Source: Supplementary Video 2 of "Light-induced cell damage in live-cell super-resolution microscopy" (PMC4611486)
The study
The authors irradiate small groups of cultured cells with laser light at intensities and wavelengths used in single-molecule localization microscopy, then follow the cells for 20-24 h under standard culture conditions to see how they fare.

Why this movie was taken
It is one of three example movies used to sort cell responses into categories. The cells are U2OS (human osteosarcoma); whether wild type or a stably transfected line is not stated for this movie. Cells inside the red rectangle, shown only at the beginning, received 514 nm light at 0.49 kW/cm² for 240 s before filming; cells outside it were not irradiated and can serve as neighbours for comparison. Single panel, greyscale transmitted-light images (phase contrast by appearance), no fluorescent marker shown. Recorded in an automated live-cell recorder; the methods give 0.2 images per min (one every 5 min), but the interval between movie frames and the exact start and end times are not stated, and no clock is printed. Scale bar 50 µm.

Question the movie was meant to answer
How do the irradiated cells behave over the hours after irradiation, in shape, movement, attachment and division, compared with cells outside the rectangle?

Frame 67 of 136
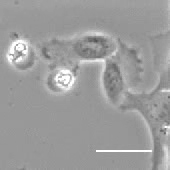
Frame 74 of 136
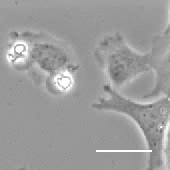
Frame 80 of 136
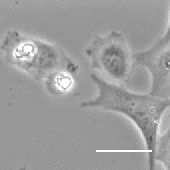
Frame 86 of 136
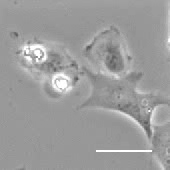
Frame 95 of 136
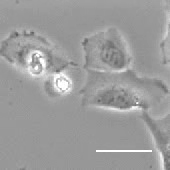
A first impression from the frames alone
Each corpse loses its blister and becomes mobile at about the time living lamellae reach it. Seen: the first corpse's blister persists from frame 62 to about 74, then can no longer be traced at 78-80 as the neighbour surrounds it, and the corpse starts to be dragged. The second corpse's blister lasts about 40 frames (66-105) while the corpse stays pinned with an almost unchanged heart-shaped outline. It is lost at about 106-109 as neighbours' lamellae arrive, and the corpse then moves. Inference: live cells may nibble, burst or peel off the ballooned membrane, and the blister or its base may anchor the corpse. Blister removal could be a first handling step before a necrotic corpse is transported. The notes treat blister loss and transport separately. Alternatively, the overlying lamella simply hides the blister.

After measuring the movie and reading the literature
Dead cells' blisters vanish before neighbours drag them
In one movie, two light-killed cells (2 of 2) lost a pale membrane blister while touched by a crawling living neighbour and began to be dragged at about the same time, but whether the neighbour removed the blister, and whether the blister had held the corpse down, is untested.

The tests that would settle cause (a membrane label, z-sections, isolated corpses of the same class) cannot be run here. What follows concerns 2 corpses in one movie and one partial comparison.

Two irradiated cells round up, turn phase-bright and extrude a pale balloon at frames 57-59 and 62. This resembles lytic ballooning, which is inference. A live neighbour arrives and 2 of 2 balloons disappear from view at about the time the corpse starts travelling. A static dust speck rules out stage drift.

The order differs between them. In corpse 1, contact comes at 68-69 and motion at 74-75, while the crescent is lost only by 77-78. The neighbour overlaps the site, so the blister may be hidden. In corpse 2, the blister survived some 35 frames of edge contact. Its far side then vanished within 1-2 frames, 105-106, over apparently bare substrate; a lamella is visible there, and the corpse moves, from 107-109. That test overturned my initial view that the lamella simply covers the blister. It also shows that the apparent gradual fade from 99 was largely halo contamination. A lamella too thin to see remains possible.

The anchoring idea fares poorly. Corpse 2 slid 2.6 px at 81-86 with its blister attached, and corpse 1 started moving before its crescent had gone. Only corpse 2's final movement follows blister loss.

Video 3 does not repeat the sequence. Its 1 contacted blister is indented and re-rimmed as a lamella surrounds it, but not clearly lost; 1 untouched blister persists; the frozen pair does not move. Light fixation makes it an imperfect control.

The best reading is contact-associated collapse or removal of the balloon, followed by traction on the remnant from the same neighbour, at about 50%. Spontaneous rupture during contact is a serious rival: the loss was abrupt after long tolerated contact, and an early protrusion on corpse 1 disappeared with no neighbour present. No balloon membrane is seen inside a live cell, so nibbling is untested.

The source paper labels these cells apoptotic or frozen. Nothing on blisters or corpse handling was found in its text, Methods, supplement text or Figs 1, 2 and 5, although Fig. 1b t4 incidentally shows the neighbour around both corpses. The nearest published result has live non-professional cells pulling, engulfing and ripping necroptotic cells; pushing of apoptotic targets and large persistent blebs in lytic death are also known. What remains new is small: a balloon lost during contact, before transport in 1 of 2 corpses.

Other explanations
1. Spontaneous rupture or deflation that happens during contact: about 0.25. For: corpse 2's loss is abrupt (105-106) after long tolerated contact; its blister had already lost contrast from 64 to 82; corpse 1's early dark protrusion (32-36) vanished by 37 with no neighbour touching. Against: 2 of 2 losses coincide with a nearby advancing lamella; Video 3's untouched blister lasts more than 125 frames.

2. Optical concealment by the lamella: about 0.2 overall. For: corpse 1 is overlapped by the neighbour as its crescent is lost; Video 3's blister loses its dark rim as lamella surrounds it. Against: corpse 2's far side is lost before visible lamella entry, although a lamella too thin to see cannot be excluded; Video 3's dome outline remains visible.

3. The blister anchors the corpse and its loss frees it: about 0.05. For: in corpse 2, loss precedes movement by 2-4 frames. Against: corpse 2 slid with its blister at 81-86; corpse 1 began moving before its crescent was fully gone; Video 3's corpse stayed put, though its blister was only reshaped and it is light-fixed and spread, so that is weak. Dark retraction fibres are a more plausible tether.

4. Drift, refocus or splicing: excluded.

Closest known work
Nearest: PMC6796833 (opened). Live fibroblast-like peers touch necroptotic cells with pseudopods, pull them in and engulf them; two live cells ripped one corpse apart. Same: non-professional neighbours pulling lytic corpses in time-lapse. Left as new: a ballooned blister lost while touched, then transport of the remnant, in light-killed U2OS, seen in 2 corpses of one movie.

PMC13522565 (opened by keyword): zebrafish epithelial arms push apoptotic targets. Same: live cells transport corpses; differs: in vivo, no blister.
PMC12528690 (opened by keyword): apoptotic cells leave anchored membrane footprints which phagocytes grab; relevant to fibres as tethers.
PMC6994697 (opened by keyword): adherent lytic death with persistent large blebs, swelling and rupture; no neighbours. Supports spontaneous rupture as a rival.
PMC6695441 (opened by keyword): necrotic cells engulfed by normal cell lines.
Not opened: PMC5216131, PMC7956485.

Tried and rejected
Rejected after test: simple covering of corpse 2's blister by a lamella. Fixed-box blister intensity was spoiled when corpse 2 shifted at 83; replaced by corpse-centred sectors and angle bins. The sector count, taken alone, suggested a graded fade over 99-106; a check shows the early part is halo contamination on the near side. The sector count failed for corpse 1. Phase-correlation drift crashed and template drift was poor; a dust speck was used. Centroids jumped on multi-lobed corpse 1; template tracking is also weak at low correlation (78, 84, 86). Region means in Video 3 were uninformative; the kymograph was used.

